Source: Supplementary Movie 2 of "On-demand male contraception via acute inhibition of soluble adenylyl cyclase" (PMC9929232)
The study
The authors test compounds that inhibit soluble adenylyl cyclase (sAC), a bicarbonate-regulated enzyme that makes cAMP, on mouse and human sperm in vitro and in male mice.

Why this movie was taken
It is part of the in vitro tests on human sperm from healthy donors. Sperm are tethered to glass in a shallow chamber at 37 °C and filmed in dark field (20x objective, 200 frames per second). There is no fluorescent marker; brightness is scattered light. Six panels, one sperm each: left column no inhibitor, middle column TDI-10229 (5 µM), right column TDI-11861 (100 nM in the movie description, 10 nM in the matching figure legend). Top row: before 25 mM bicarbonate; bottom row: after adding it (+ HCO3-). Dashed lines separate the columns. No clock or scale bar is visible in the first and last frames, and playback speed is not stated.

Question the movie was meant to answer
How does the sperm tail beat before and after bicarbonate, and does either sAC inhibitor make a difference?

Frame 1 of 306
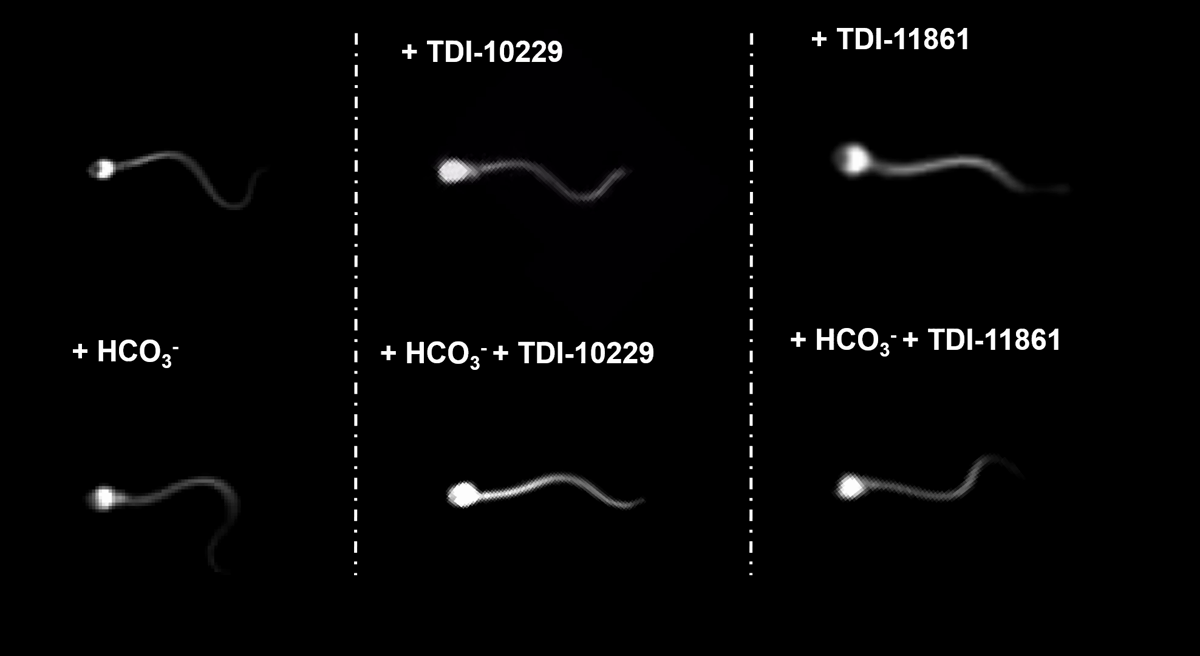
Each panel holds one human sperm, a motile cell stripped down to a DNA-packed head, a mitochondria-bearing midpiece and a long flagellum. Inside the tail runs a 9+2 axoneme, where dynein motors burn ATP to slide microtubule doublets past each other; because sliding is restrained and dyneins act alternately on opposite sides, it becomes bends that travel from the head toward the tip. From other work, bicarbonate entering sperm directly stimulates sAC, and the resulting cAMP activates protein kinase A, which speeds the beat within seconds to minutes as an early step of capacitation. The experiment asks whether blocking sAC with TDI-10229 or TDI-11861 removes that response while leaving the basal beat, which should need ATP but less cAMP.

All six flagella are caught in smooth bends, with a fairly straight region near the head and larger curvature farther out, as expected of a propagating wave. The bicarbonate-treated cell without inhibitor has the sharpest bend, its distal tail folded nearly at right angles to the midpiece, whereas both TDI-10229 cells look shallower. One still catches each tail at an arbitrary beat phase, so this difference cannot yet be assigned to bicarbonate or drug, and beat frequency remains unknown.

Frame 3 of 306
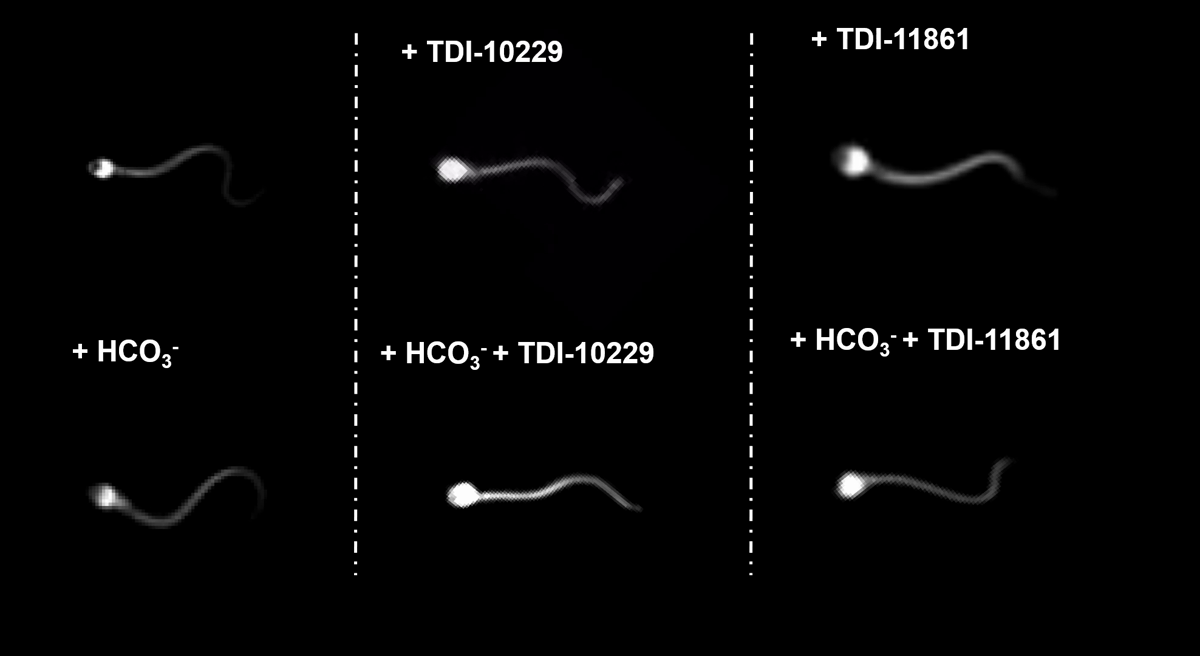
All six sperm are actively beating: in each, dynein-driven sliding carries the existing bends away from the head. In the untreated cell the main crest has moved from about a third of the way along the tail to just past its middle, while an opposite bend forms behind it near the midpiece. That order is what a base-to-tip wave requires, with dyneins on opposing sides of the axoneme probably taking turns. Both inhibitor-treated pairs also propagate waves, so neither compound has abolished the basal beat in these cells.

The bicarbonate-treated cell without inhibitor reshapes most. A deep new bend develops close to its head while the folded distal tail swings outward, so the near-right-angle fold seen earlier was a passing phase, and its proximal tail is not persistently straight. The bicarbonate plus TDI-10229 cell changes less, but bends still travel well in the bicarbonate plus TDI-11861 cell. No full cycle has passed, so beat frequency, and therefore any sAC effect, remains unresolved.

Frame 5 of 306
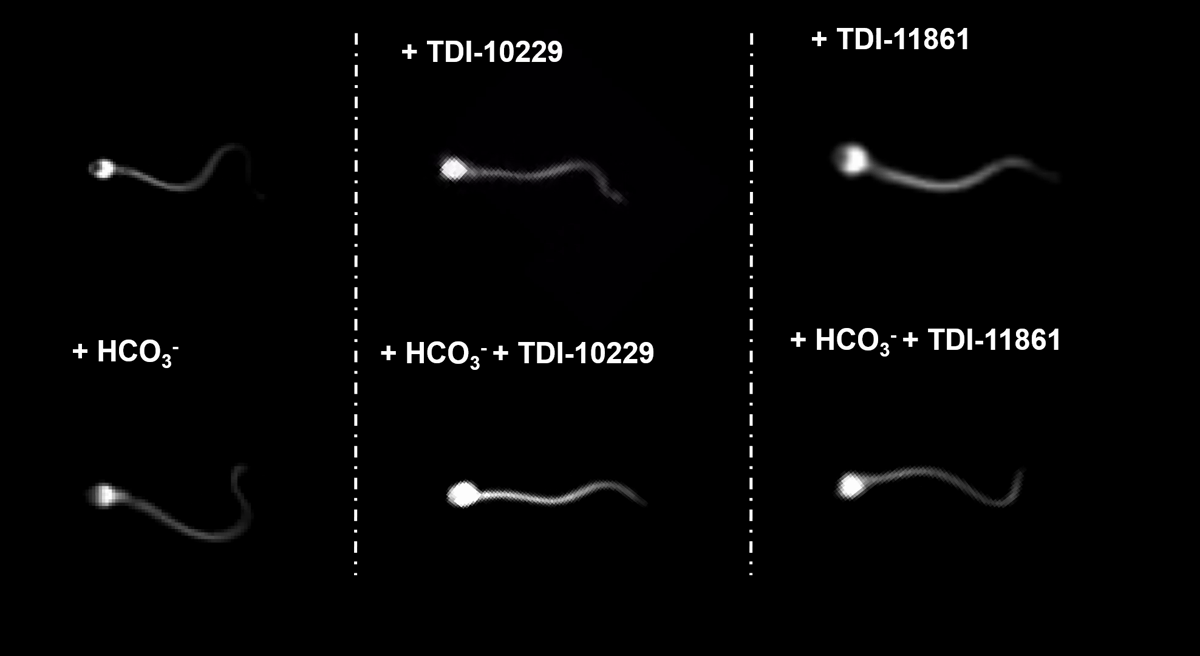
The bicarbonate-treated cell without inhibitor throws the deepest bend, but its beat is not running ahead of the untreated one. Its deep bend has travelled about a third of the visible tail, and the tail beyond it turns sharply back across the cell's axis; this is the longest bend displacement among the six. Judged by whole-tail shape, however, both it and the untreated cell have completed a little under a third of a beat, so what stands out is the size of its bends rather than faster dynein cycling. Bends in the bicarbonate plus TDI-10229 and bicarbonate plus TDI-11861 cells move only about an eighth of the tail, roughly a fifth of a beat. That would fit sAC inhibition blunting the response, but the TDI-11861 cell without bicarbonate advances just as little, so bicarbonate failure cannot be inferred from so short an interval.

Bend shape is less telling: the bicarbonate plus TDI-11861 cell also carries a tight distal hook, so strong curvature there does not require full sAC activity if the drug is blocking the enzyme. Both TDI-only cells keep passing bends toward the tip, consistent with an intact basal beat.

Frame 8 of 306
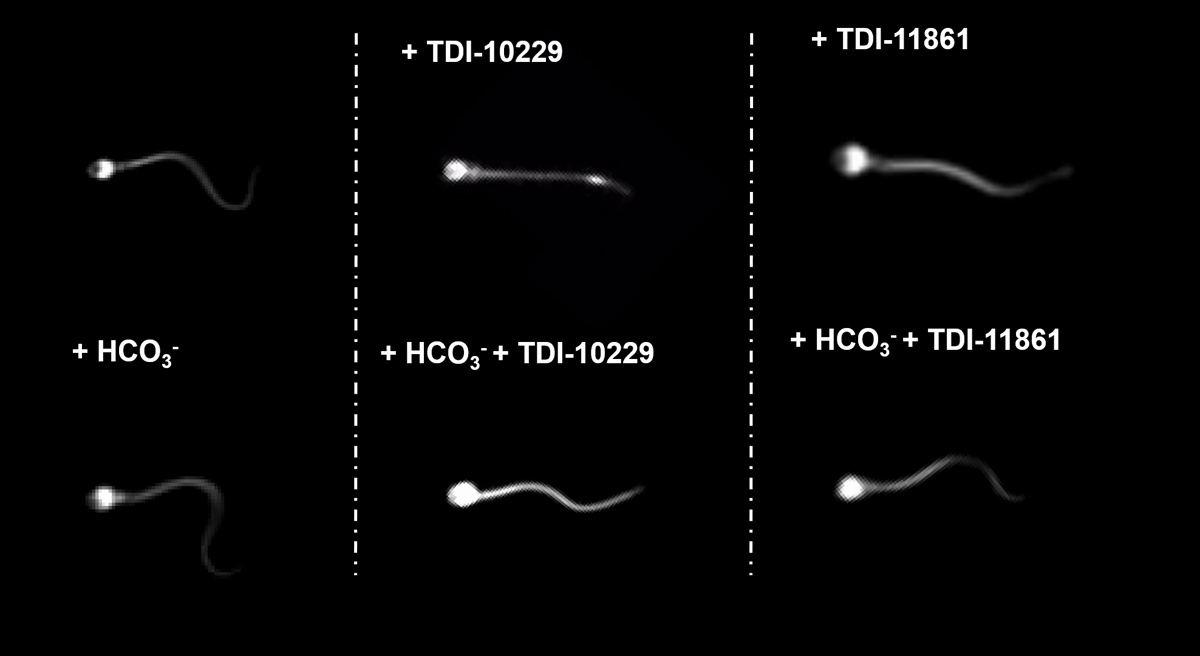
Over this stretch the axonemes alternate their bending direction: as one bend runs out toward the tip, the opposite one grows near the midpiece. In the untreated cell, the mid-tail bend reaches the distal third while a reverse bend builds behind it. The bicarbonate-treated cell without inhibitor makes the same switch more deeply, its new proximal bend swinging the whole distal tail across to the other side. Both complete about two fifths of a beat, so the two axonemes are keeping the same pace.

The bicarbonate plus TDI-10229 cell also comes close to inverting its shape, so its bends are shallow but its cycle is proceeding. The bicarbonate plus TDI-11861 cell advances its bend less, with only a faint reverse curve behind it.

The TDI-10229-only tail now looks straight, with a bright distal spot. The tail is probably bending out of the focal plane and being seen partly end-on, so this is not evidence of a stalled axoneme.

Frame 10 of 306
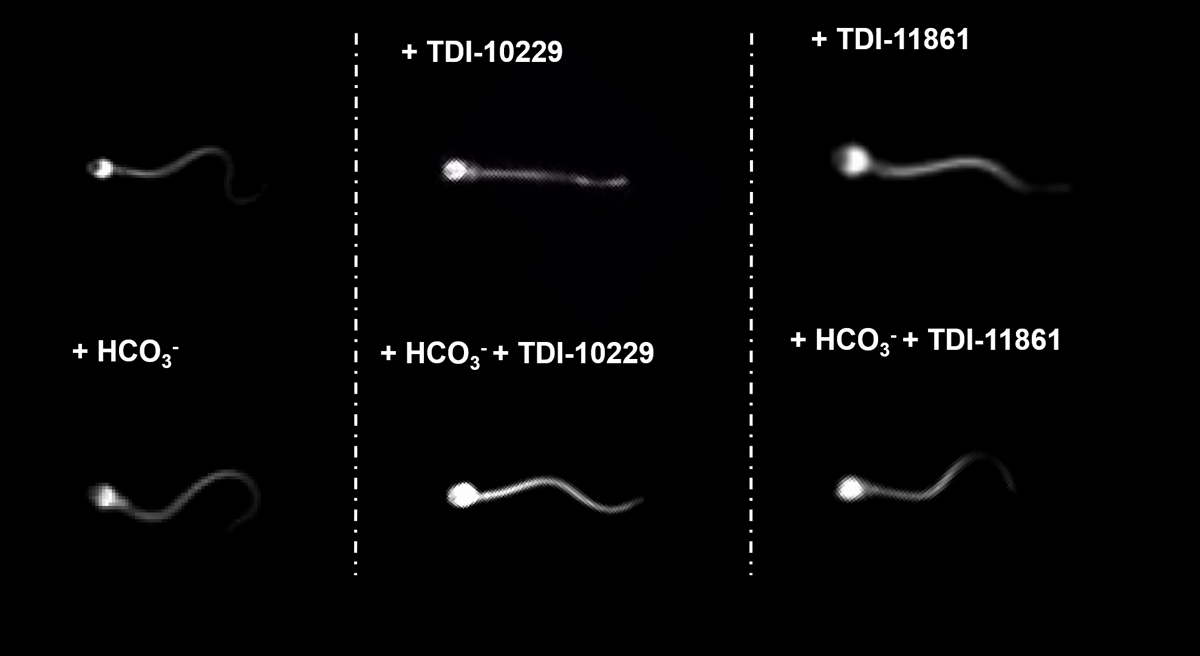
The bicarbonate-treated cell without inhibitor now bends hardest close to its head: a deep reverse bend has grown just behind the midpiece, tilting the head slightly, while the earlier crest runs tipward and the distal tail curls back. The untreated cell makes the same switch with a shallower proximal bend, yet its crest covers a similar share of the tail, roughly a quarter. So the contrast between these two cells is so far in bend amplitude, not in speed.

In both bicarbonate-plus-inhibitor cells the main crest advances less, about a tenth of the tail. That would fit sAC block limiting cAMP-driven dynein activity, but the TDI-11861-only cell completes no more of its beat, so the slower pace is not confined to cells that should be responding to bicarbonate. A reverse curve in the bicarbonate plus TDI-11861 cell, faint before, is now definite, so its cycle is proceeding.

In the TDI-10229-only cell the bright spot has moved to the tip while a second, weaker one follows behind it. Bends pointing along the line of sight would probably look like this, so the axoneme is still sending waves tipward although the tail looks straight.

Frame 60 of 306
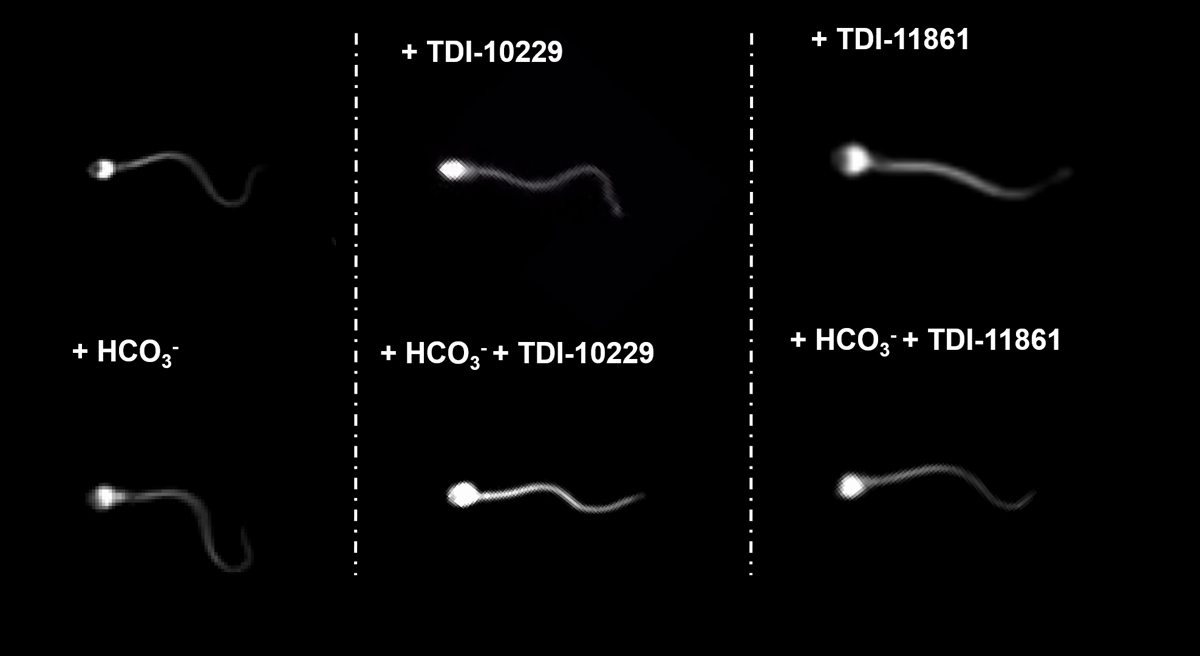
The bicarbonate-treated cell without inhibitor beats no faster than the untreated one: over these fifty frames both axonemes repeat their shape about every six and a half frames, and only the size of the bends separates them. The bicarbonate-treated cell given TDI-10229 needs a little over eight frames and the one given TDI-11861 about ten, against about eight and a half for TDI-11861 alone. Slower cycling with inhibitor would fit a lower cAMP supply to protein kinase A and the dyneins, but with no acceleration in the uninhibited pair there is no rate response here for the drugs to block, and each condition is one cell. The TDI-10229-only panel holds every fifth image or so twice, so its beat cannot be timed against the others.

All six cells still beat, so neither inhibitor has stopped the motor. The TDI-10229-only tail went from straight to clear travelling bends near frame 23, flattened again with a bright moving spot near frame 47, and bends clearly once more now, its head looking narrower. The cell is probably turning about its long axis while tethered, carrying its beat plane in and out of view, rather than stalling and restarting.

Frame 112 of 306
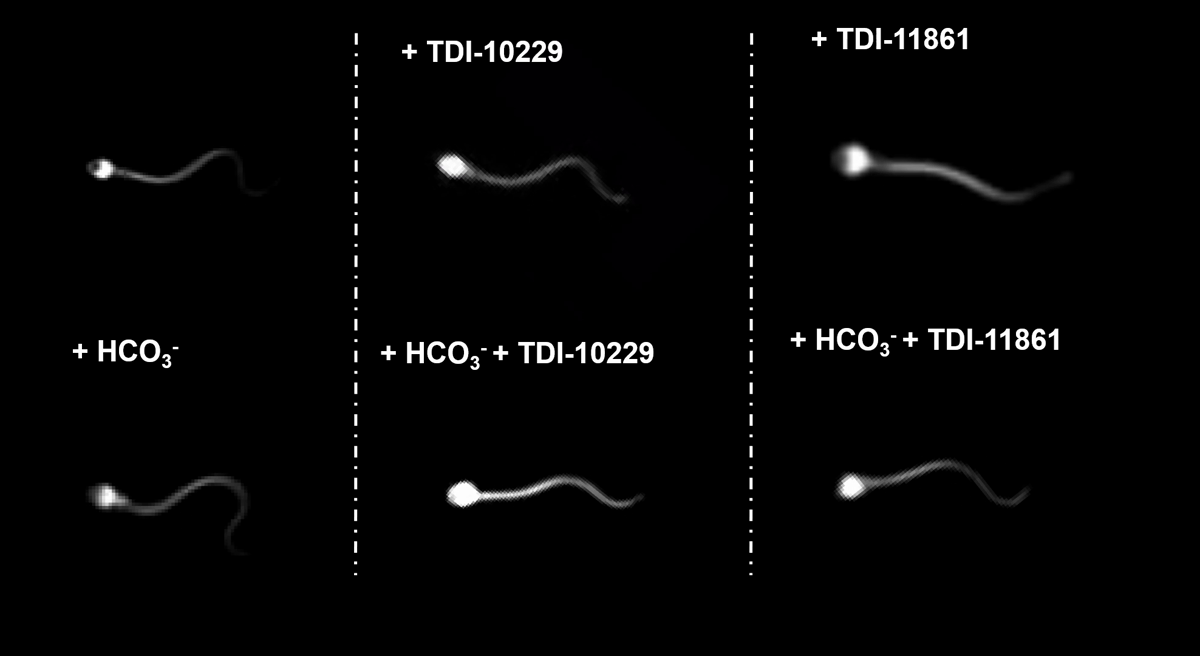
All six axonemes keep a steady beat over this interval, with no sign of stalling or progressive acceleration, so each cell seems settled in its state rather than still responding. The bicarbonate-treated cell without inhibitor and the untreated cell both return to a matching shape in a little over six frames. The bicarbonate-treated cells given TDI-10229 or TDI-11861 still take about eight and ten frames, and TDI-11861 alone between eight and nine. The inhibitor cells remain the slower ones, which would fit less cAMP for the dyneins, but bicarbonate itself has still not quickened the uninhibited beat, and each panel is one cell.

The uninhibited bicarbonate cell also sweeps its tail widest. The bicarbonate plus TDI-11861 tail is not shallow: it makes a tall crest, dims toward its tip, then turns up sharply, probably leaving the focal plane during part of each cycle. The bicarbonate plus TDI-10229 tail waxes and wanes, its mid-tail swing falling to less than half near frames 70 to 76 and recovering by about frame 85, so its bending amplitude is not fixed. The TDI-10229-only cell turns edge-on again near frame 82 and is back in view by frame 107.

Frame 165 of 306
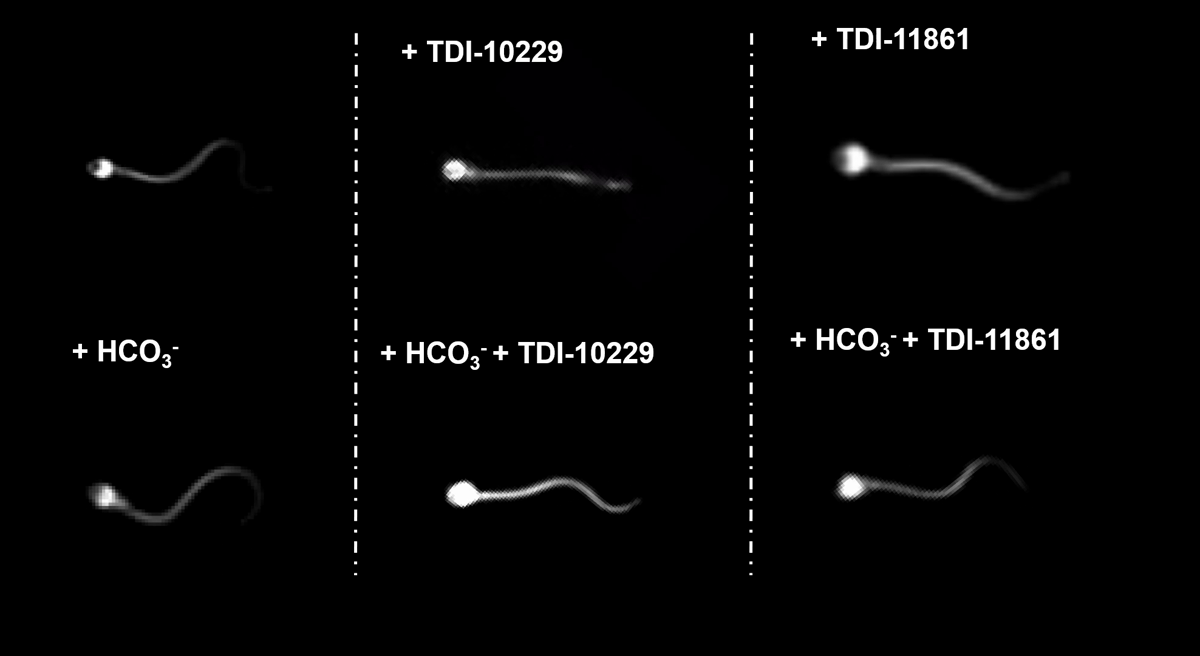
The six axonemes keep the same kinds of beat as before. The untreated and bicarbonate-only flagella still regain a matching shape in the same time, about six and a half frames, so bicarbonate has no visible effect on rate in this pair. What persists is the larger bending of the bicarbonate-only cell: the tail swings deeply to both sides and curls back distally.

The bicarbonate-treated cells given TDI-10229 or TDI-11861 still cycle more slowly, in a little over eight and about ten frames. That remains compatible with sAC block limiting cAMP, but it could reflect cell-to-cell differences.

The TDI-10229-only tail flattens twice in this interval, near frames 133 and 162, each time with a bright spot running toward its tip, and shows wide bends in between. These flat spells have come about every forty frames since the start, or every five beats or so. A beat plane that turns steadily edge-on and back would produce this, so the cell is probably rolling while its head is held. No earlier stretch is replayed, so the repeats are separate events and the axoneme has kept working through each of them.

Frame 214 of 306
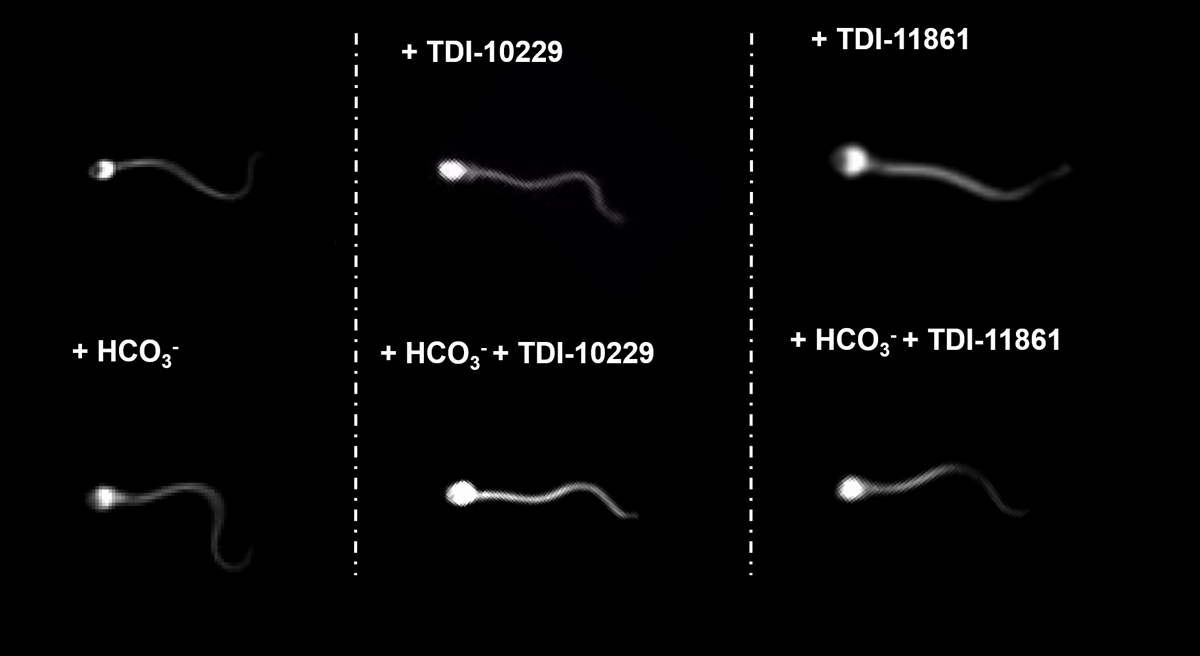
Every cell keeps a steady beat. Over this interval the untreated and bicarbonate-only axonemes again regain matching shapes in the same time, about six and a half frames. Bicarbonate shows no speed-up here, only deeper bending, with the distal tail swung nearly across the cell's axis.

The slower cells are still the bicarbonate-treated ones given inhibitor: about eight frames with TDI-10229 and about ten with TDI-11861, whose TDI-11861-only partner takes a little over eight. This fits sAC block limiting cAMP-driven dynein cycling, but with one cell per condition it could be individual variation.

The TDI-10229-only tail now gives better evidence for rolling. It went edge-on near frame 204, about forty frames after its last flat spell, and its bright spot moved tipward over several frames before vanishing, as a travelling bend pointing along the line of sight would. Clear in-plane bends followed as the head narrowed. Its axoneme is probably beating normally while its beat plane turns.

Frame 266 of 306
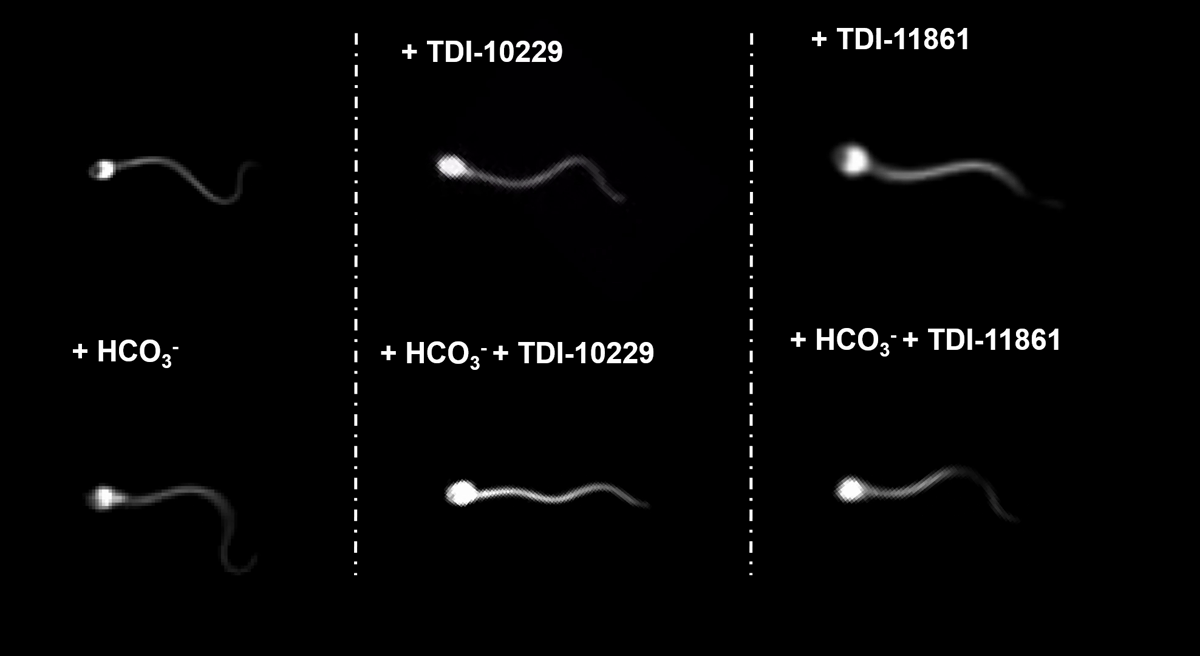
The untreated and bicarbonate-only axonemes now give a firmer sign that they cycle at the same rate: both regain matching shapes in about six and a half frames, and each has completed about forty-one beats since the start. A one-frame difference in period would have pulled them several beats apart by now. The bicarbonate-only cell still bends its tail far more deeply, so if cAMP and protein kinase A are acting here, wider bending shows it better than speed.

The TDI-10229-only cell turned edge-on once more near frame 244, its tail flattening behind a bright moving spot, and has since swung back to wide in-plane bends, so its rolling continues on the same schedule. Because its panel repeats images, it cannot show whether that drug alters the basal rate.

With bicarbonate added, the TDI-10229 cell takes about eight frames and the TDI-11861 cell about ten, against a little over eight for TDI-11861 alone. So the TDI-11861 pair shows no gain in speed with bicarbonate, as sAC block predicts, although its bicarbonate cell does bend more widely than its partner. Individual variation could produce both.

